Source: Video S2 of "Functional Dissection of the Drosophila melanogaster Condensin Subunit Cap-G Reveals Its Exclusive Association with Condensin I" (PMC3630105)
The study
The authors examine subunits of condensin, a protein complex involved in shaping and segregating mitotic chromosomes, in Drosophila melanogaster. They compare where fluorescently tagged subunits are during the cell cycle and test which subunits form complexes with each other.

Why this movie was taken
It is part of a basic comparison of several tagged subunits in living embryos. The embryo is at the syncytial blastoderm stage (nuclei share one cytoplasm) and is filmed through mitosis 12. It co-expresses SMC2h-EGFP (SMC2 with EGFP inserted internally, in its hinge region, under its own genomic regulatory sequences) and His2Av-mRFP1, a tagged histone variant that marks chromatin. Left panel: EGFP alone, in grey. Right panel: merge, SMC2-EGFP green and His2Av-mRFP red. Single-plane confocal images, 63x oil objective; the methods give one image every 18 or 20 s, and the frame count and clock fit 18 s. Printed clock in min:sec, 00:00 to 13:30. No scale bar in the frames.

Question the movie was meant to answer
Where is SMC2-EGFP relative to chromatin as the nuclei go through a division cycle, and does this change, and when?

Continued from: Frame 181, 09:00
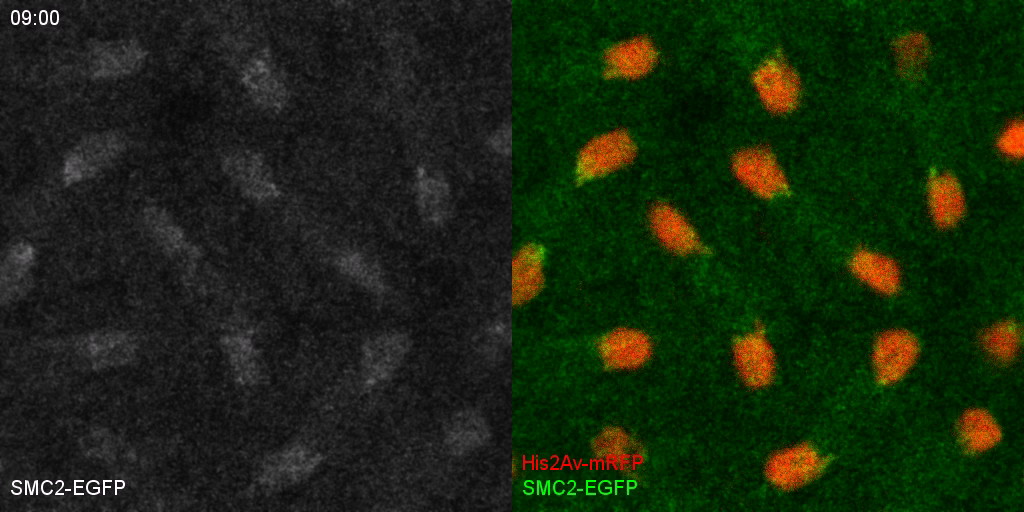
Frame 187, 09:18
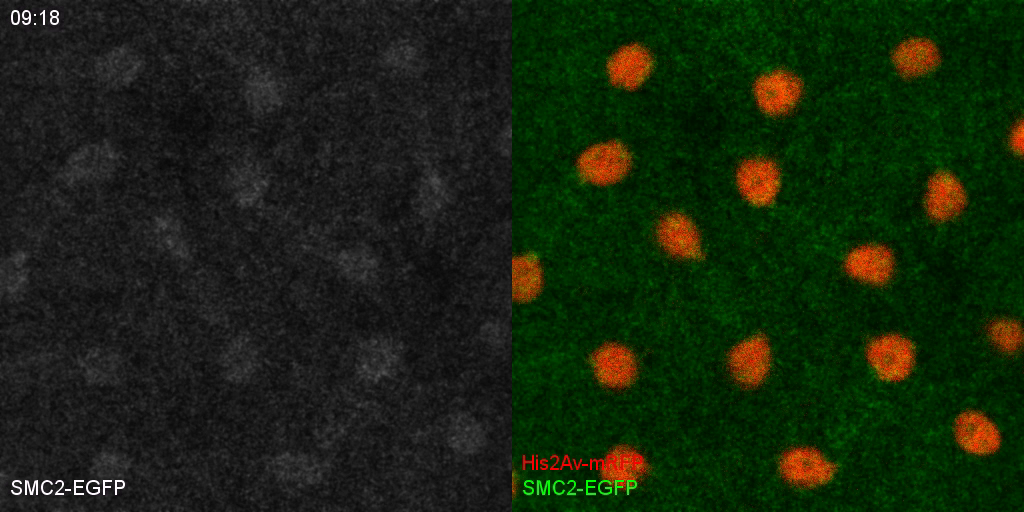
The chromosomes have finished their poleward movement and are rounding into daughter nuclei, while condensin continues to leave them. Sister distances no longer grow and shrink by 7 to 10 percent in the pairs that can be followed, as expected if spindle pull has ended and the masses relax. His2Av-mRFP stays strong as the ovals shorten into rounder, compact bodies. Most trailing arm tips are drawn in, leaving only small points in the nuclei left of and below centre.

SMC2-EGFP has fallen to faint patches, about a sixth of the metaphase level per His2Av, yet every daughter nucleus is still roughly 1.5 to 1.8 times as bright as the cytoplasm. The tips that held it at 09:00 have lost most of their excess, so SMC2 is now spread fairly evenly over each mass. Arm retention therefore delayed release by only one or two time points. With chromatin still compact, histone packing and chromatin cross-linking, probably by BAF, which bridges chromosomes at mitotic exit (PMC11835388), could hold the masses together. Faint SMC2 between some sisters may be protein in the midzone. No nucleus is darker than the cytoplasm, so the loss reflects unbinding rather than established exclusion, even if envelopes are already reforming.

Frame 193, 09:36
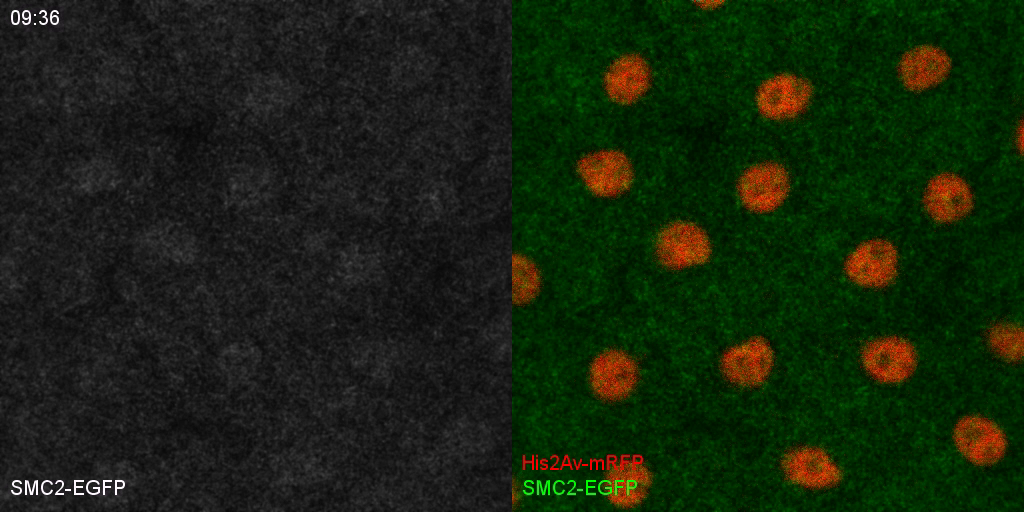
The daughter nuclei are reforming and starting to decondense, while the last tenth or so of condensin is still leaving them. Within 18 s SMC2-EGFP per His2Av roughly halves again, to about a tenth of its metaphase level. By eye only faint haze remains, but every measured nucleus is still some 20 to 50 percent brighter than the surrounding cytoplasm. About nine tenths has therefore gone within a minute of its first clear sign of release at 08:42, and the rest is either still bound or caught inside the closing envelope.

Many chromatin masses round up and widen by roughly a tenth, while His2Av-mRFP dims slightly, as expected if packed chromatin begins to spread. Import through newly assembled pores could drive this swelling, but a focus shift could add to it. The arm point left of centre has been drawn in. Many nuclei now show a His2Av-poor centre, already hinted at 09:18, probably because the chromosomes were arranged in a ring around the spindle axis.

No nucleus is yet darker than the cytoplasm in SMC2, so renewed exclusion has not become detectable.

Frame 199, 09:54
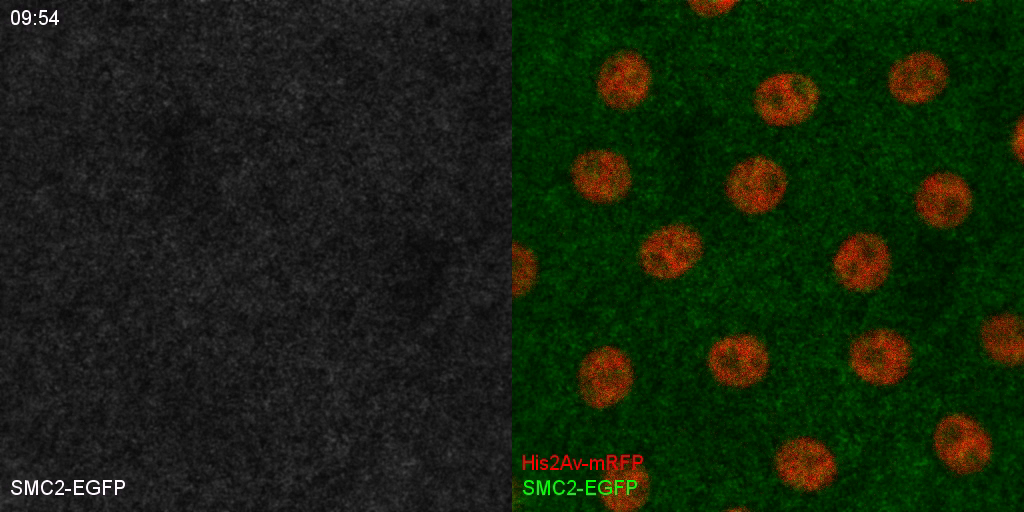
The daughter nuclei are swelling and their chromatin is loosening, and the last condensin excess on it has almost gone. Most nuclei widen by about 15 percent in 18 s and become rounder, while His2Av-mRFP dims but its total per nuclear profile stays nearly constant, as expected if the same chromatin spreads through a larger volume. Growth in nearly every nucleus makes a focus shift a less likely sole cause and fits import through newly assembled pores, which implies that the envelopes are largely closed.

His2Av-poor pockets now appear in several nuclei, including the one left of centre that had none at 09:36, and some nuclei have two or more. A single chromosome ring therefore cannot explain them all; nucleoplasm opening between decondensing chromosomes probably contributes.

SMC2-EGFP is now so even that nuclei cannot be picked out from the cytoplasm by eye; they average only about 6 percent above it. The nuclei are thus close to the balance point between enrichment and exclusion. SMC2 enclosed during envelope assembly probably still has to be diluted or exported, with out-of-focus cytoplasm also masking a shallow deficit.

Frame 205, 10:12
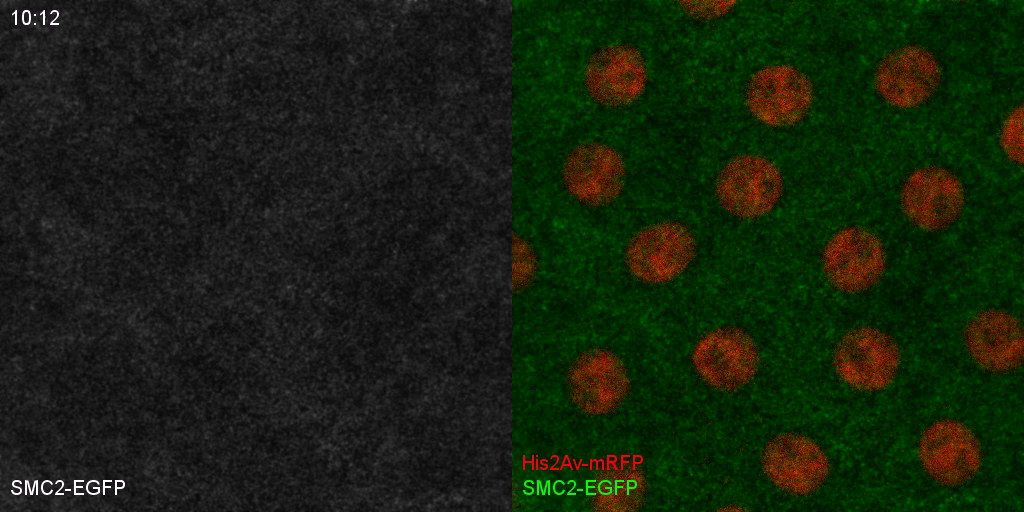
The daughter nuclei keep expanding into early interphase of the next cycle, their chromatin continues to unpack, and condensin has just passed from enrichment to deficit inside them. Most profiles widen by a further 5 to 12 percent in 18 s, and those that were still oval, such as the one below centre, grow most across their short axis and become rounder. If they grow similarly in depth, this adds roughly a quarter to their volume, which fits continued import through pores in a closed envelope.

His2Av-mRFP dims again, and its poor pockets become shallower and less sharply bounded in several nuclei. Decondensing chromatin is probably spreading into the gaps between former chromosomes, although growth also changes which level the single plane samples. DNA replication probably begins about now, but neither marker reports it.

SMC2-EGFP still looks nearly even by eye, but all measured nuclei now lie 7 to 19 percent below their surrounding cytoplasm. No single shallow deficit would be convincing against the noise; their agreement is. Exclusion is therefore beginning as the nuclei swell, though it is far from the depth seen at 01:48, so enclosed SMC2 may still be diluting.

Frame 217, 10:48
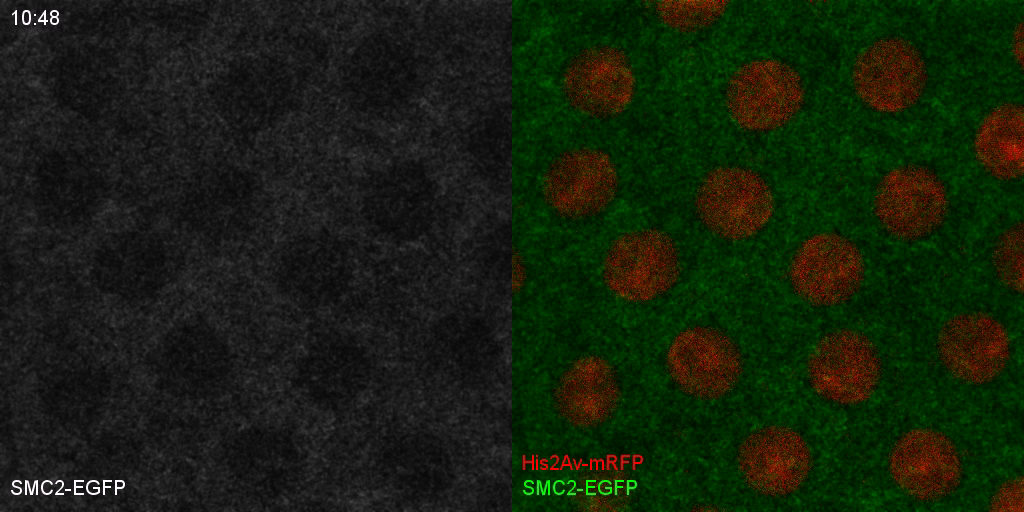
The daughter nuclei have become places that shut condensin out again, restoring the interphase arrangement seen before mitosis. In SMC2-EGFP, shallow dark areas cover every nucleus by 10:30, at about 77 percent of the surrounding cytoplasm, and by 10:48 they are broad dark holes at about 67 percent, though softer-edged than those at 01:48. The envelope was probably closed earlier, so this gradual deepening fits enclosed SMC2 being diluted by imported volume. Profiles widen by a further 10 to 15 percent over 36 s, which would add roughly 40 percent to nuclear volume if growth is similar in depth. The nuclear signal falls by about a fifth, which such dilution could supply if part of that signal is out-of-focus cytoplasm; export or degradation could help. The cytoplasm itself hardly changes, so the holes deepen because the nuclei darken.

His2Av-mRFP dims and evens out, with most of its poor pockets filled, so chromatin keeps decondensing as condensin is excluded. The smaller nucleus at the lower left lags in size, or is cut off its equator. All nuclei drift together, probably carried by cortical flow or embryo movement.

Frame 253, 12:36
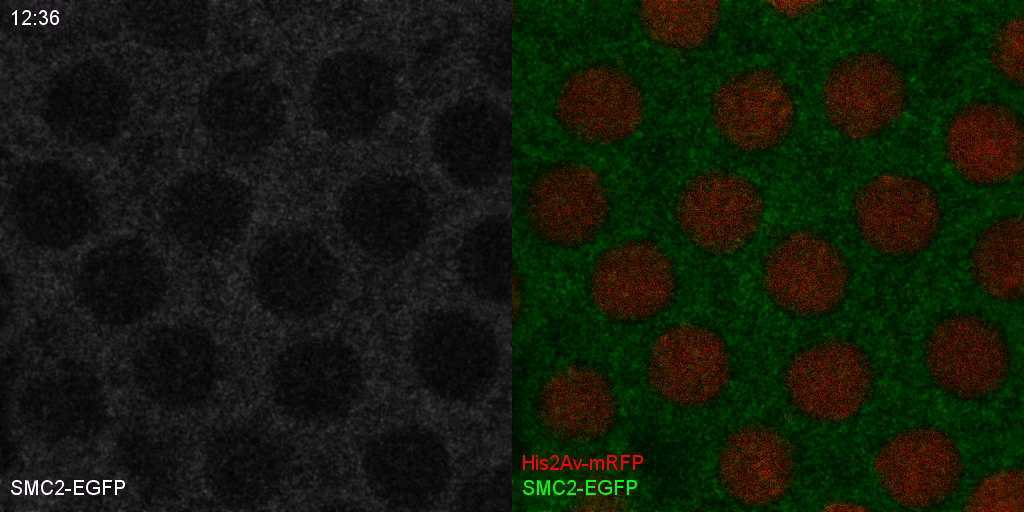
The daughter nuclei are settling into interphase of cycle 13, with condensin again firmly shut out. The SMC2-EGFP holes deepen and sharpen mainly by 11:24 to 11:42, then change little, so the arrangement seen at 01:48 is back about three minutes after the first clear release of condensin from chromatin. Nuclei keep growing, but more slowly: profiles widen by about 12 percent on average over 108 s, which would add about 40 percent to their volume. Dilution of trapped SMC2 could therefore account for some of the deepening. What signal remains inside may be mostly out-of-focus cytoplasm.

His2Av-mRFP dims further and becomes nearly even, as expected if chromatin fills the enlarging nuclei; its total per nuclear profile does not fall, so bleaching contributes little. The upper right-edge nucleus keeps a bright focus until 12:18, then it weakens; it is probably heterochromatin or a late-unpacking region, and it carries no matching SMC2. The lower left nucleus widens by about as much as its neighbours but remains smallest, so its lag persists, or it is still cut off its equator.

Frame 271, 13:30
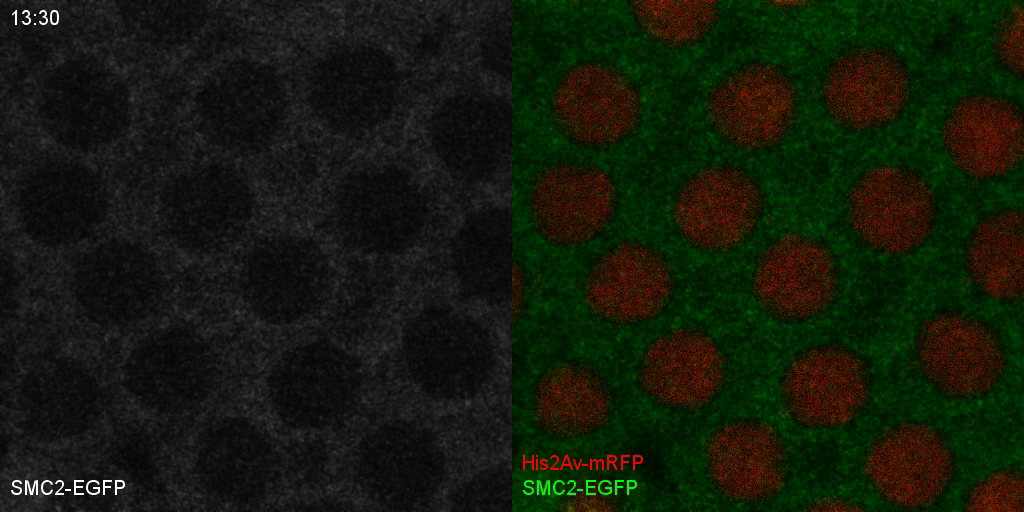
The daughter nuclei have settled into a steady interphase of cycle 13, with condensin still shut out and no return to chromatin. Growth has nearly stopped: most profiles change by only a few percent over 54 s, within frame-to-frame variation, so net import has probably slowed or the plane now cuts near their equators. The lower left nucleus stays smallest without catching up, which makes a simple lag less likely and an off-equator section, or a truly smaller nucleus, more likely. His2Av-mRFP remains diffuse, without threads or lasting foci, as expected while DNA is probably being replicated.

SMC2-EGFP holes stay as deep as at 12:36, so the exclusion is stable. Over the whole cycle, SMC2 foci formed in several nuclei from about 03:54, while the nuclear barrier still held, and SMC2 left chromatin between 08:42 and 09:54. A deficit inside nuclei followed by 10:12 and was clear by 10:30. Nine tenths of the bound SMC2 had gone while the chromatin was still brighter than the cytoplasm, so release cannot simply result from nuclear exclusion. A mitotic-exit switch, probably dephosphorylation, most likely ends binding first, and the envelope then keeps SMC2 out.

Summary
The syncytial nuclei share one pool of SMC2, the condensin core, and both the nuclear envelope and the mitotic state control its access to DNA. From 00:00 to about 03:36, interphase nuclei grow and largely exclude SMC2-EGFP, although His2Av-mRFP shows early compact foci and the exclusion slowly becomes shallower after about 02:00. SMC2 foci appear in several nuclei from 03:54 and in all by 04:48, while nuclei are still darker than cytoplasm. By 05:06 the barrier is visibly lost and SMC2 coats most chromatin. Loading relative to His2Av levels off by 05:42. The spindles gather chromosomes into plates by 06:00, and condensin stays along plates and arms through metaphase, with a weaker unbound pool around the spindle. Anaphase starts between 07:30 and 08:06, nearly synchronously, and SMC2 still lines the trailing arms at 08:24. It starts leaving at 08:42, has lost about nine tenths by 09:36 and shows almost no excess at 09:54; the masses stay compact until about 09:36. Daughter nuclei then swell and decondense, and exclusion begins by 10:12, is firm by 11:42 and stays stable to 13:30. Cdk1-dependent phosphorylation and its reversal probably drive loading and release, but neither was measured.

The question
The movie answers this clearly for bulk SMC2. SMC2 is mainly cytoplasmic in interphase (00:00 to 03:36), joins chromatin from about 03:54 and coats it by 05:06. It largely overlaps His2Av from prometaphase through most of anaphase (06:18, 08:24), leaves from 08:42 to 09:54, and is excluded again from 10:12, obviously so at 10:48 to 13:30. Timing is good to about one or two 18 s frames. The movie answers only partly whether a small pool lies inside interphase nuclei, because out-of-focus cytoplasm could supply that signal, and whether the first foci are centromeric. It cannot speak for every subunit: in a companion embryo Cap-G-EGFP is concentrated in interphase nuclei. Nor can it separate condensin complexes or show that condensin causes compaction.

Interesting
1. SMC2 leaves the poleward chromatin before the midzone-facing arms (08:42 to 09:00). All eight sets measured show it, and Cap-G-EGFP does the same in a companion embryo. Graded dephosphorylation, perhaps opposed by Aurora B and residual Cdk1 at the midzone (PMC6706241), could explain this. I am confident of the order, but not of the cause. Acute Aurora B inhibition after anaphase onset, with a centromere marker and faster volume imaging, would test it.

2. Chromatids draw together as SMC2 leaves, and nuclear SMC2 then slides through equality with the cytoplasm (09:54) into deficit (10:12 to 10:48) as nuclei swell. In fly embryos, removing condensin I in metaphase also compacts most chromatin further (PMC5451211). Other factors, perhaps BAF, may hold telophase chromatin together, while trapped SMC2 is diluted. The sequence is quite secure; the mechanisms are guesses. Rapid BAF depletion, with lamin and import reporters, would help.

3. SMC2 forms foci before the nuclear barrier visibly fails (03:54 to 04:48). The earlier His2Av foci carry no clear SMC2 until 03:36, and one gains it at 03:54. Slow nuclear entry precedes this, so SMC2 may be imported and load at particular sites. I am moderately sure, given the single plane. Tagged centromere protein, a soluble permeability probe and separate condensin I and II subunits would test this.

